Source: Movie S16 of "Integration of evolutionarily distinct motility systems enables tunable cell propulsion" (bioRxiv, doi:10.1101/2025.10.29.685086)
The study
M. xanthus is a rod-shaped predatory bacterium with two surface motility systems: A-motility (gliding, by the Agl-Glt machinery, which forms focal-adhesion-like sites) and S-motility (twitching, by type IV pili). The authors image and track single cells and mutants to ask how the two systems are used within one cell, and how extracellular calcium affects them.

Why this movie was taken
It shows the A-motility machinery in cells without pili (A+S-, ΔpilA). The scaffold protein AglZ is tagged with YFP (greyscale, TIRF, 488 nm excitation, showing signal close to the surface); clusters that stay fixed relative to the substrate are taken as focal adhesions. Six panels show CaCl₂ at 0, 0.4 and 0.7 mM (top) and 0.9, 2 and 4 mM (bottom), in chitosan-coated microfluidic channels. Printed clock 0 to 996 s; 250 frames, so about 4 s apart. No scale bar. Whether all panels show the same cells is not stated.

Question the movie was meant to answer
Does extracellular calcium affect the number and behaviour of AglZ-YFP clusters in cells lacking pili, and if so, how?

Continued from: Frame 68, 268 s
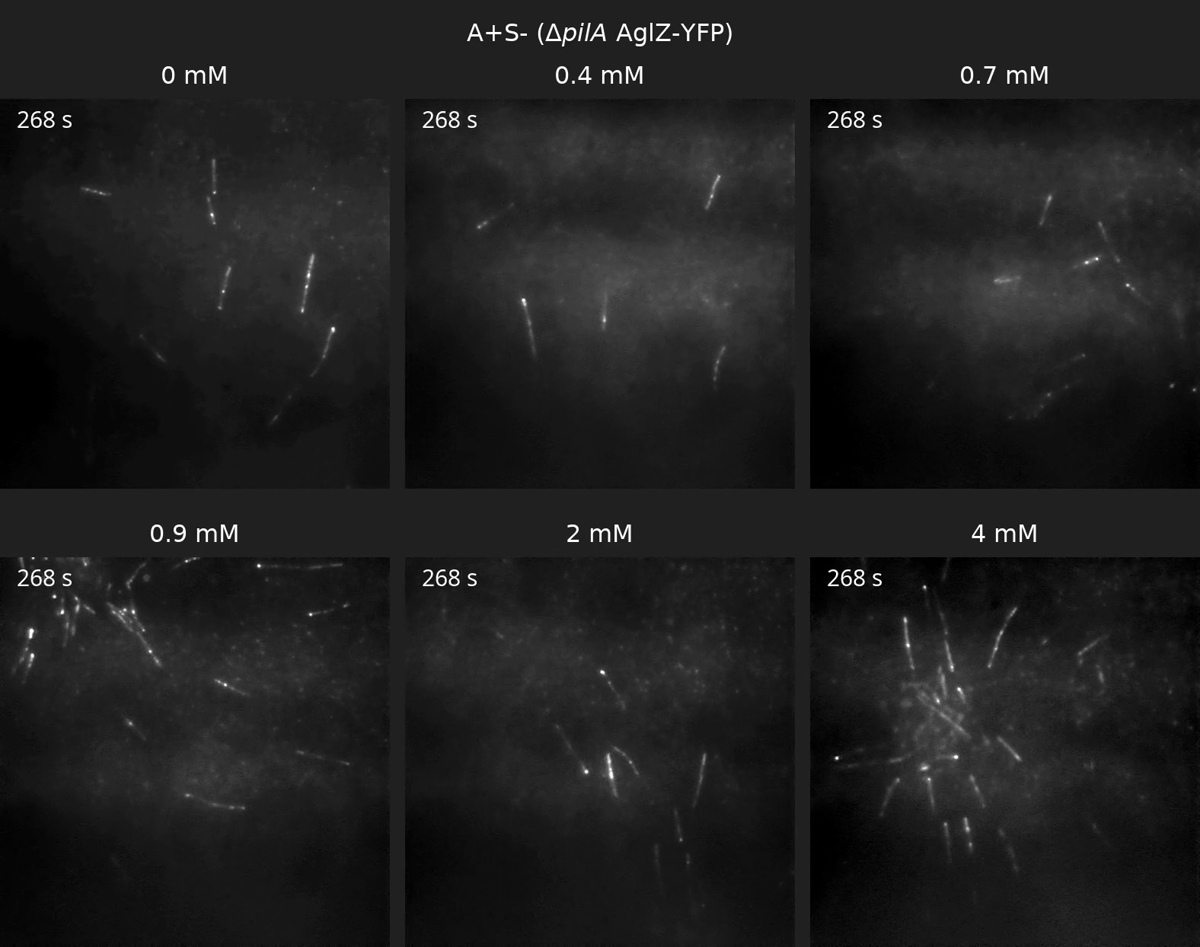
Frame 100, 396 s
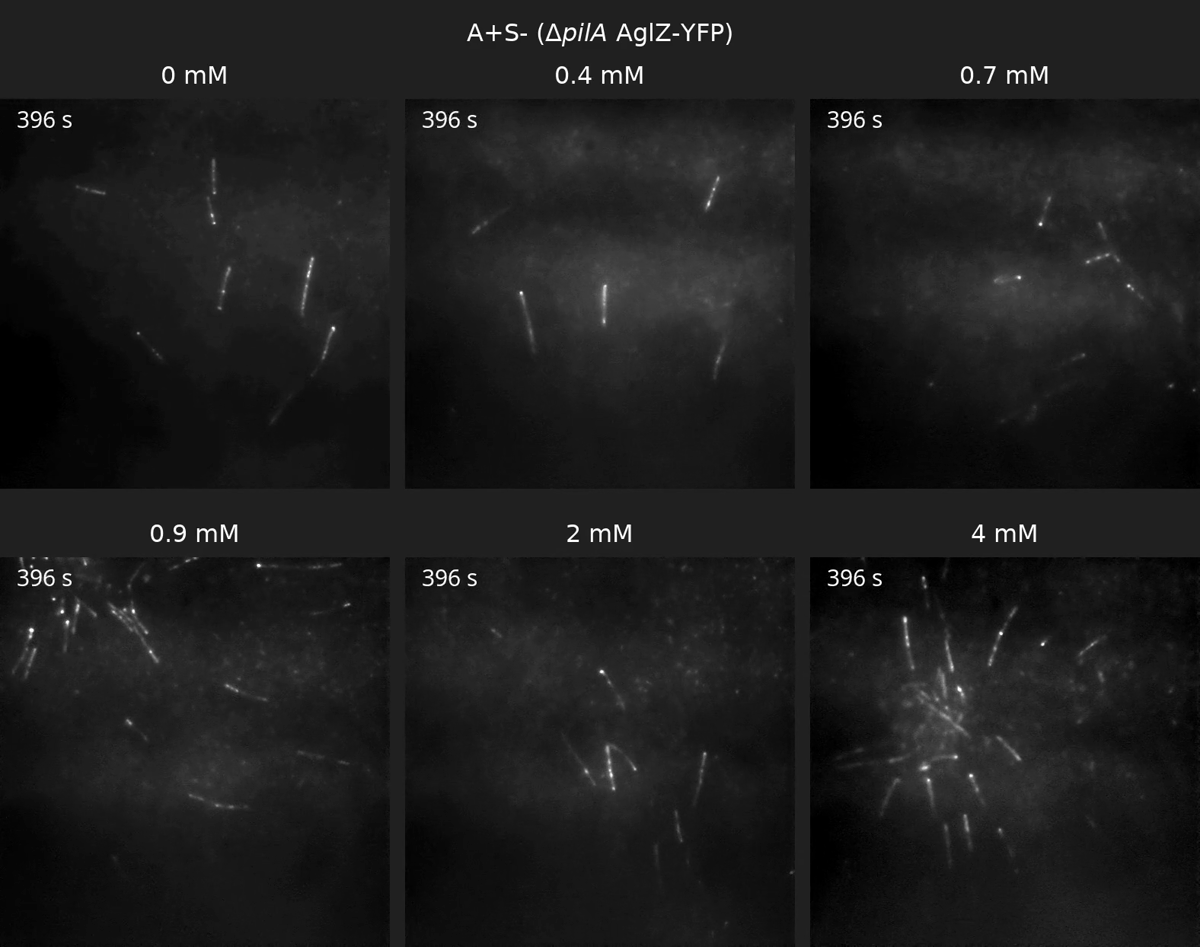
One 2 mM cell completes a true reversal. AglZ had already gathered at its former rear pole; the cell now glides that way by about a fifth of its length, and its new front passes beyond the focus, which stays almost in place as an adhesion should. Polarity therefore switched before movement resumed. A neighbour glides the opposite way past its own fixed focus.

At 0.9 mM, the short-looking cell's rear has come close to its fixed focus. The focus dims around 332 s but is as strong at 396 s as at 268 s, so disassembly has not begun. At 0.7 mM, the gliding rod's rear reaches the site of its fixed focus, now about half as strong as at its peak, much of an adhesion cycle.

Also at 0.7 mM, AglZ-YFP in what looks like one stationary cell is strongest at one end around 332 s and at the other by 396 s. That could be polarity switching, tilting, or two overlapping rods brightening in turn. A neighbour builds a strong polar focus without travelling. At 0.4 mM, the end of a slow cell opposite its existing focus brightens abruptly around 340–350 s, by recruitment or surface contact. Outer 4 mM cells gain or lose polar foci with little movement, and without calcium one cell creeps about a fifth of its length.

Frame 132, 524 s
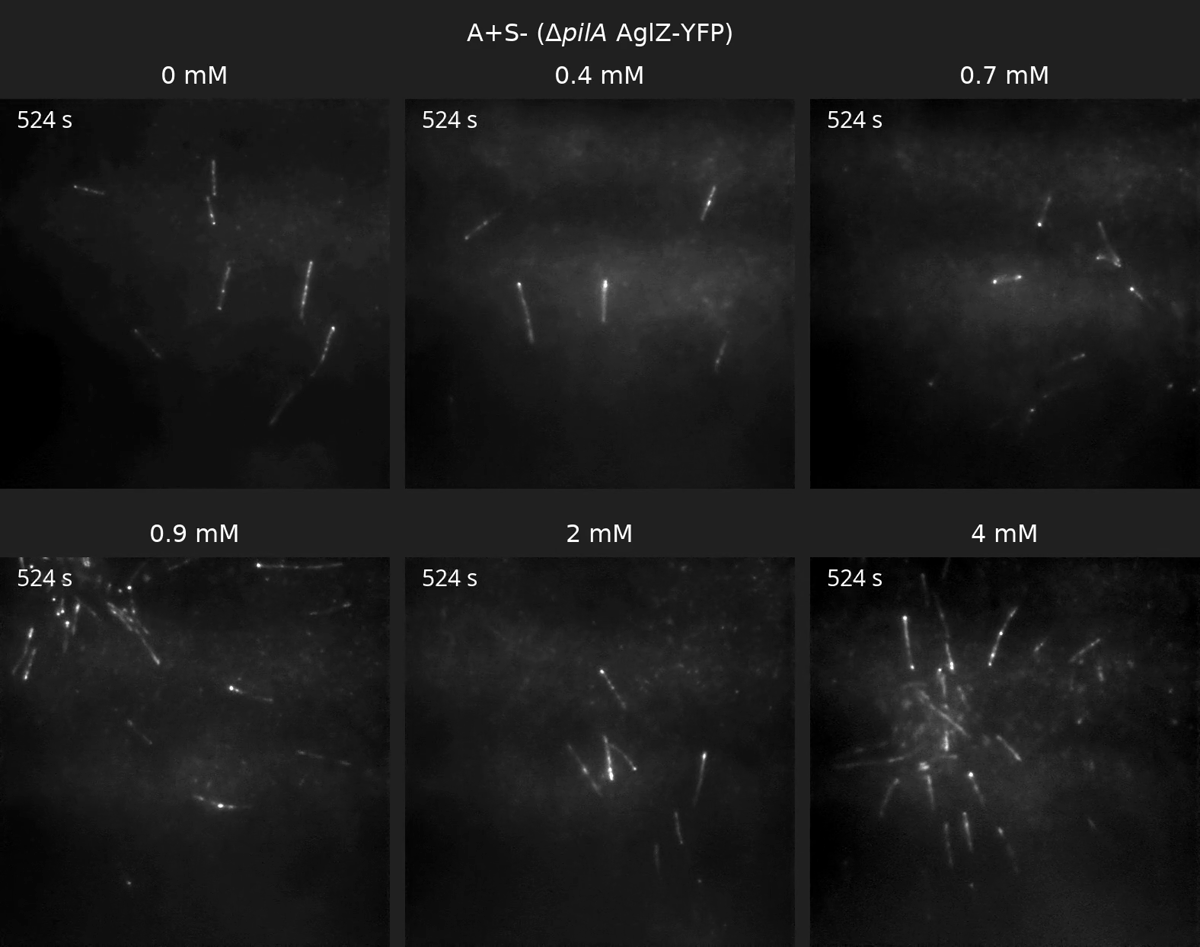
The gliding cycle at 0.9 mM nears its end: the short-looking cell creeps onward and its AglZ focus, now at the rear, fades rapidly from about 460 s and has almost dispersed, which fits adhesion disassembly at the lagging pole. A neighbour builds a bright focus near its trailing end by about 440 s that stays roughly fixed as the cell inches forward. Another brightens at mid-body with little travel, so more AglZ in a cluster does not mean more speed.

At 2 mM, the reversed cell and its neighbour glide on in opposite directions, each by roughly a sixth to a quarter of its length past a fixed focus, which argues against drift and shows anchored complexes working at this calcium level too. One cell beside them carries its strong focus at the apparent trailing pole and stays put. At 0.4 mM several cells creep in different directions.

At 0.7 mM the supposed polarity switch looks doubtful, because strong AglZ now sits at both ends of a body that has not glided and may be two rods. At 4 mM an outer cell also becomes bipolar while the group stays put, and cells without calcium keep their foci and barely creep. Clusters accompany sustained propulsion in some cells and almost none in others.

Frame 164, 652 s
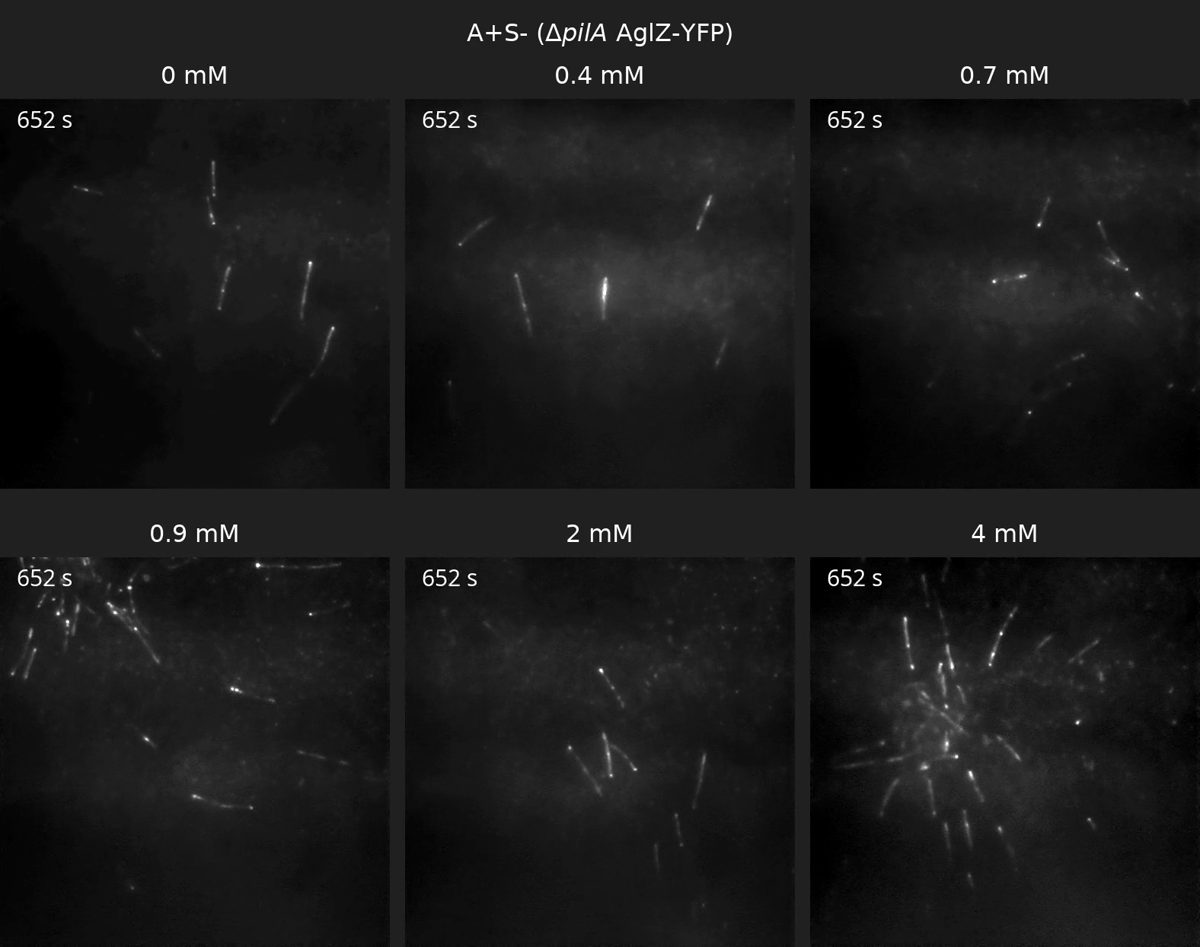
The Agl-Glt machinery completes a cycle and begins another reversal at 2 mM. One cell's rear reaches its long-fixed AglZ focus at about 590 s and the cell stops, having moved about a whole length since the start. Its reversed neighbour loses its fixed focus around 560–600 s while AglZ accumulates at the opposite pole, and forward travel stalls: a second polarity switch, not yet followed by movement.

At 0.9 mM, the short-looking glider gains a new focus by about 588 s that stays almost fixed while the rear draws closer, probably a second adhesion cycle. Its neighbour's mid-body cluster has largely faded by 568 s without travel, leaving AglZ at both poles by 652 s, so a cluster can disassemble without reaching the lagging pole.

At 0.4 mM, three cells glide roughly a seventh to a quarter of their lengths in different directions. One advances as its leading polar focus fades while a fixed focus appears farther back. At 0.7 mM, one end of the bipolar body advances while the strong focus at the other end neither moves nor fades and the stretch beside it dims, perhaps two rods parting. Without calcium, one cell's AglZ shifts from its leading to its trailing pole around 620 s and its creep ends. The 4 mM group mostly holds position.

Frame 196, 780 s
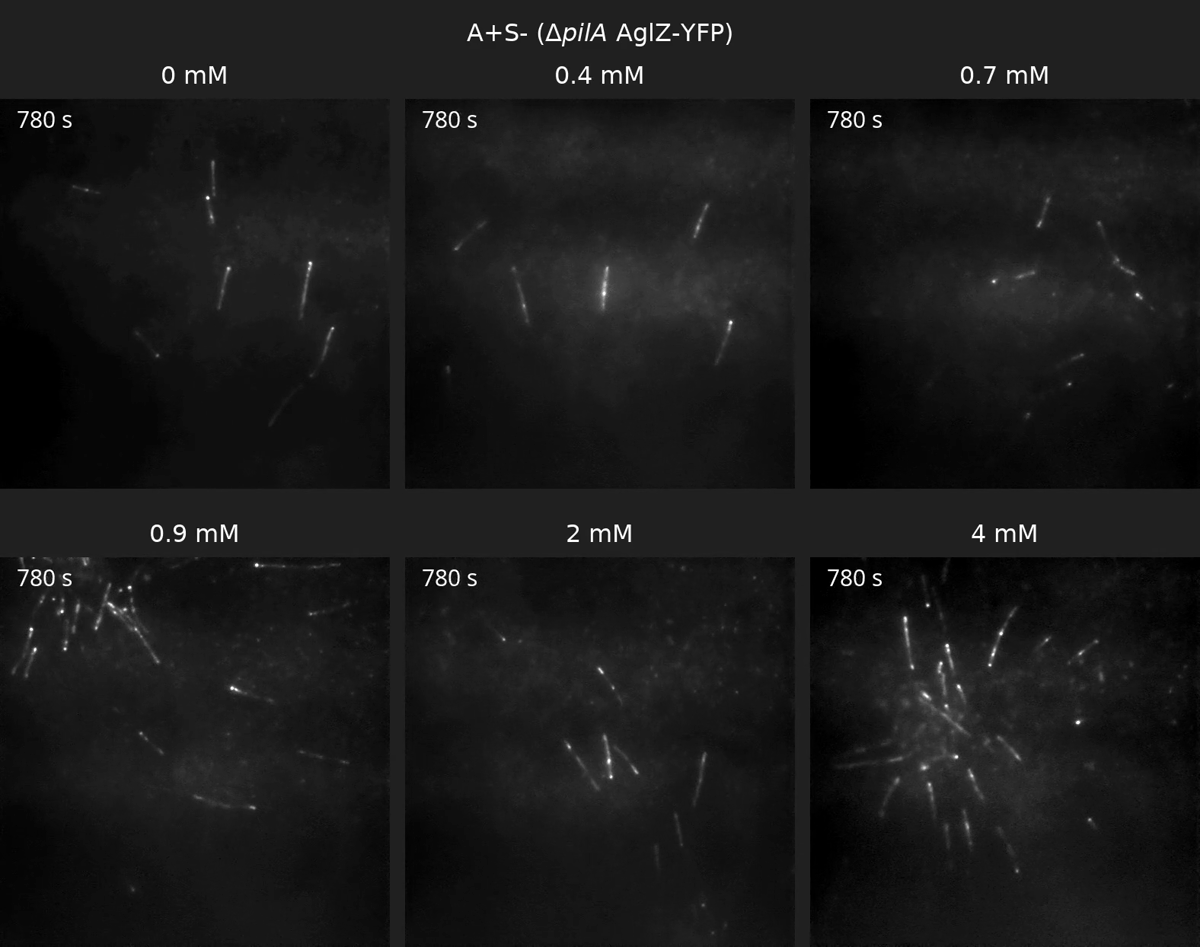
The reversing 2 mM cell starts back: after AglZ gathered at its other pole, the body moves that way by about an eighth of its length while the new focus stays almost fixed. Each change of direction in this cell therefore follows an AglZ pole switch.

The machinery keeps propelling several cells slowly at 0.4 mM. Four shift roughly a seventh to a quarter of their lengths along their own axes, two in nearly the opposite direction to the others, so drift cannot explain it. As the brightest advances, its elongated AglZ signal resolves into discrete foci, perhaps separate adhesion complexes. Another gains a strong polar focus within about 20 s, by 736 s, with little travel, through recruitment or closer surface contact.

At 0.7 mM, the supposed bipolar cell separates into two. A rod glides off by about a third of its length, and a dark gap opens behind it; AglZ is cytoplasmic, so the focus left behind must belong to a second cell. The departing rod carries its own fixed focus, which its front has passed, a better candidate adhesion. At 0.9 mM, the short glider's second focus largely disperses.

Without calcium, a focus forms where two rods meet, yet neither visibly glides. Outer 4 mM cells also rearrange foci while the group holds. No simple dose trend appears.

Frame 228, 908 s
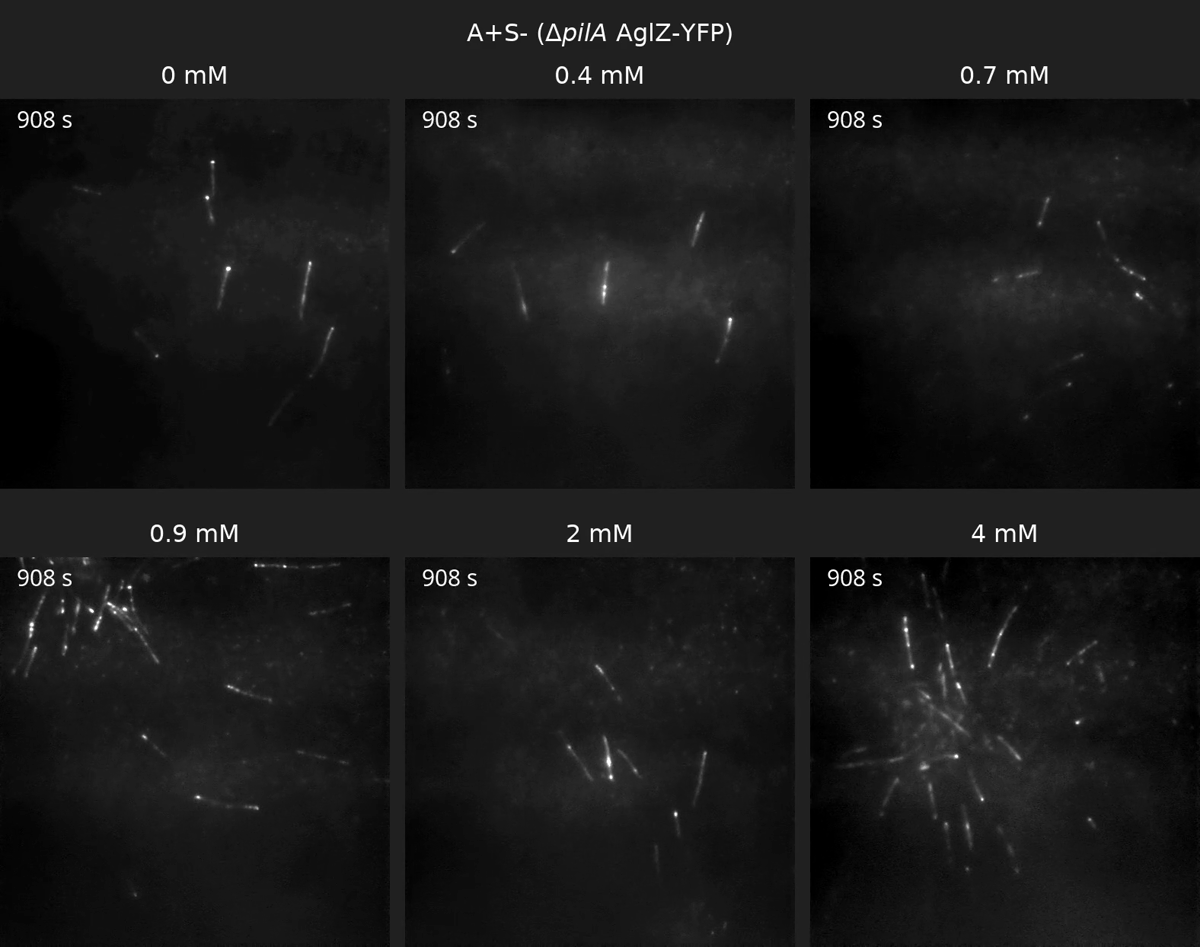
The A-motility machinery is still moving bodies past fixed AglZ. At 2 mM, the twice-reversed cell glides back about a sixth of its length, so its front now extends clearly beyond the focus that appeared at that pole. At 0.7 mM, the departed rod creeps about an eighth of its length past its own fixed focus, while the cell it left behind loses its polar focus between about 844 and 880 s without moving, by disassembly or by lifting from the surface.

At 0.4 mM, two cells glide roughly an eighth to a quarter of their lengths in nearly opposite directions. A faint third leaves its formerly leading focus fixed from about 800 s while a new front spot moves ahead. At 0.9 mM, a strong polar focus gives way to weaker foci along the body as its cell creeps that way. A longer cell there gains a focus at its apparent trailing pole.

Without calcium, two nearly stationary cells strengthen polar foci, and at 2 mM another cell builds one by 844 s with little travel, probably by recruitment. The 4 mM group holds position as several foci weaken. A cluster alone still predicts propulsion poorly, with no simple dose trend.

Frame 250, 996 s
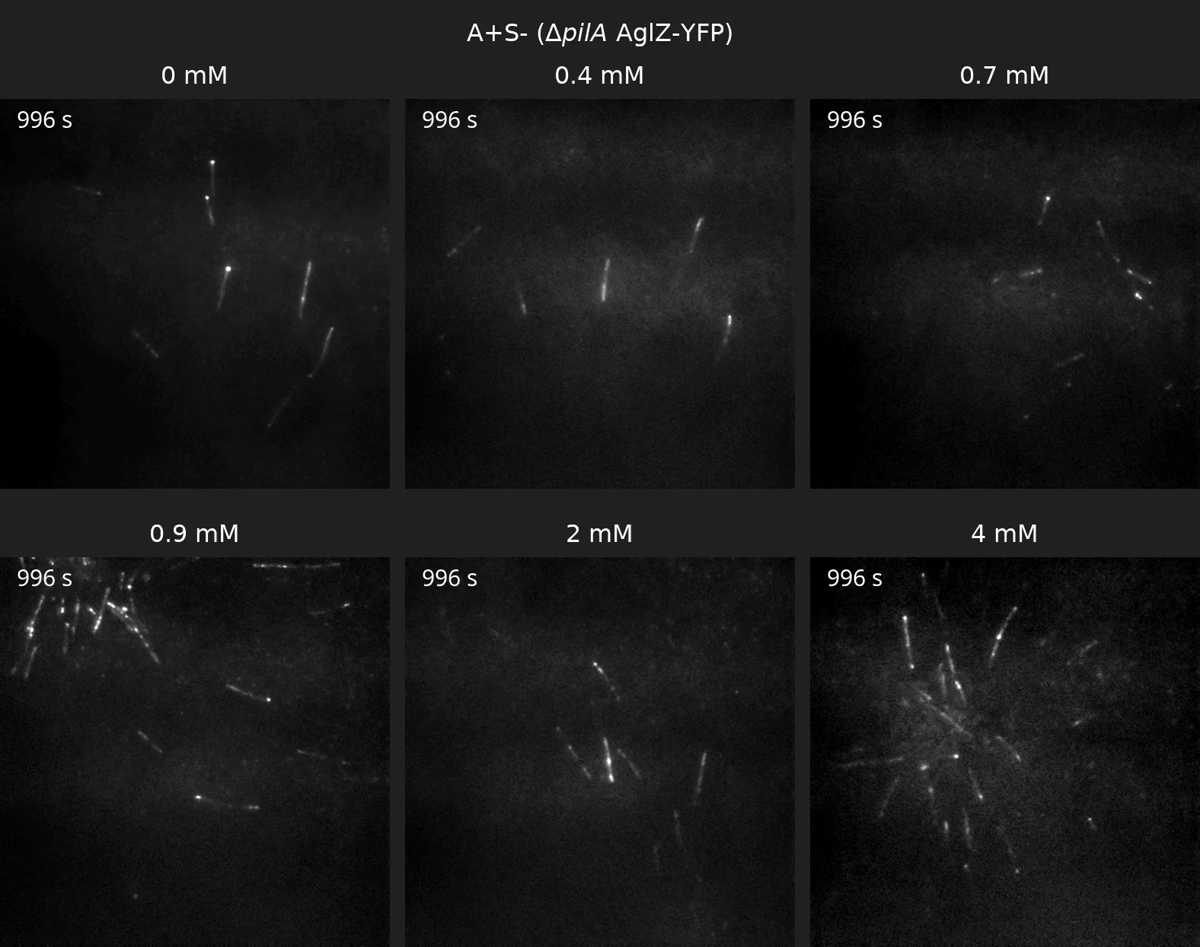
AglZ shifts between poles, and some bodies keep moving. At 0.9 mM, one nearly stationary cell loses its strong polar focus and builds one at the opposite pole by about 980 s. This resembles the relocation directed by MglA and its regulators before reversal; no reversed gliding is seen before the movie ends, so uneven surface contact remains possible. At 0.7 mM, a cell likewise builds a strong focus at one pole by 952 s while staying put.

Also at 0.7 mM, the departed rod advances by about a quarter of its length, and its rear nears the fixed focus, which weakens, as expected near the lagging pole. At 0.4 mM, a faint cell's front runs farther ahead of its fixed focus, and two others creep while the brightest cell's discrete foci give way to smoother signal. At 2 mM, one cell gains a polar focus as it edges that way, while another disperses its polar focus without clear travel. Without calcium, cells hold position; most foci persist, though one is lost. The 4 mM group stays in place.

Overall, clustering needs no added calcium, and fixed-focus gliding was clearest from 0.4 to 2 mM, with weaker travel without calcium and in the crowded 4 mM group. Few cells, unequal crowding and fading signal leave any dose trend unproven.

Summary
Without pili, these cells can move only by A-motility: AglZ helps assemble Agl-Glt complexes that, in earlier work, grip the substrate and push the body past them. AglZ is clustered in every panel from 0 s and keeps redistributing. Travel is slow. At 0.4 mM, several cells creep in different directions, most covering about a cell length by 996 s. Bodies advance past substrate-fixed foci from 0.4 to 2 mM. At 0.9 mM, one cell passes a fixed focus by 268 s; it stays strong until about 460 s and has nearly dispersed by 524 s, at the cell's rear. At 2 mM, one cell moves a whole length past a focus fixed for about 500 s and stops when its rear arrives (about 590 s). Its neighbour reverses twice, each time after AglZ switches poles (about 200–240 and 560–600 s). Without added calcium, two cells creep about 0.4–0.5 of a length and the rest barely move. The crowded 4 mM group mostly holds its place. Clusters also often form or persist without propelling the cell.

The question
The movie answers this only partly. Clusters form at every level, including 0 mM (0 s frame), so added calcium is not needed for AglZ assembly. Isolated cells carry about two detectable foci each at all six levels (averages 1.8–2.5), with no steady change, though only three to six cells per panel could be counted and background differs. Behaviour differs more: travel past fixed foci is plain at 0.4–2 mM (compare 0, 268, 524 and 996 s) but weak at 0 mM. In the study's tracking movie of pili-free, FrzE-lacking cells (S10), cells also move least at 0 mM, while the two at 4 mM glide about a length in 10 minutes. This suggests, without establishing, that calcium aids coupling to the substrate more than clustering. Foci in stationary cells cannot be shown to be adhesions.

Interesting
1. AglZ switches poles before a cell reverses. The 2 mM cell does this twice, resuming travel roughly a minute after each switch; at 0.9 mM poles exchange AglZ with no clear reversal. Polarity switching may be separable from propulsion. Good confidence in the 2 mM order, lower for stationary cells, which may tilt; co-image MglA or RomR with a membrane label, and compare *frz* mutants.

2. Propulsion is weak even with strong clusters. The 0.4 mM cells take roughly 16 minutes to cover about a cell length, well below the 2.3 ± 1.3 µm per minute reported for *pilA* cells in other work (PMC11444678). Complexes may slip on chitosan. I am confident of the slowness, not the cause; track cells on chitosan and agar, with and without CglB, and with motors stopped by nigericin.

3. The radiating 4 mM group mostly stays put while its outer cells remodel foci, although isolated 4 mM cells glide in S10. Cell–cell or matrix contacts, perhaps calcium-bridged, may hold the group against its motors. Low confidence; compare isolated and grouped cells at each dose, add EGTA, and test exopolysaccharide mutants.

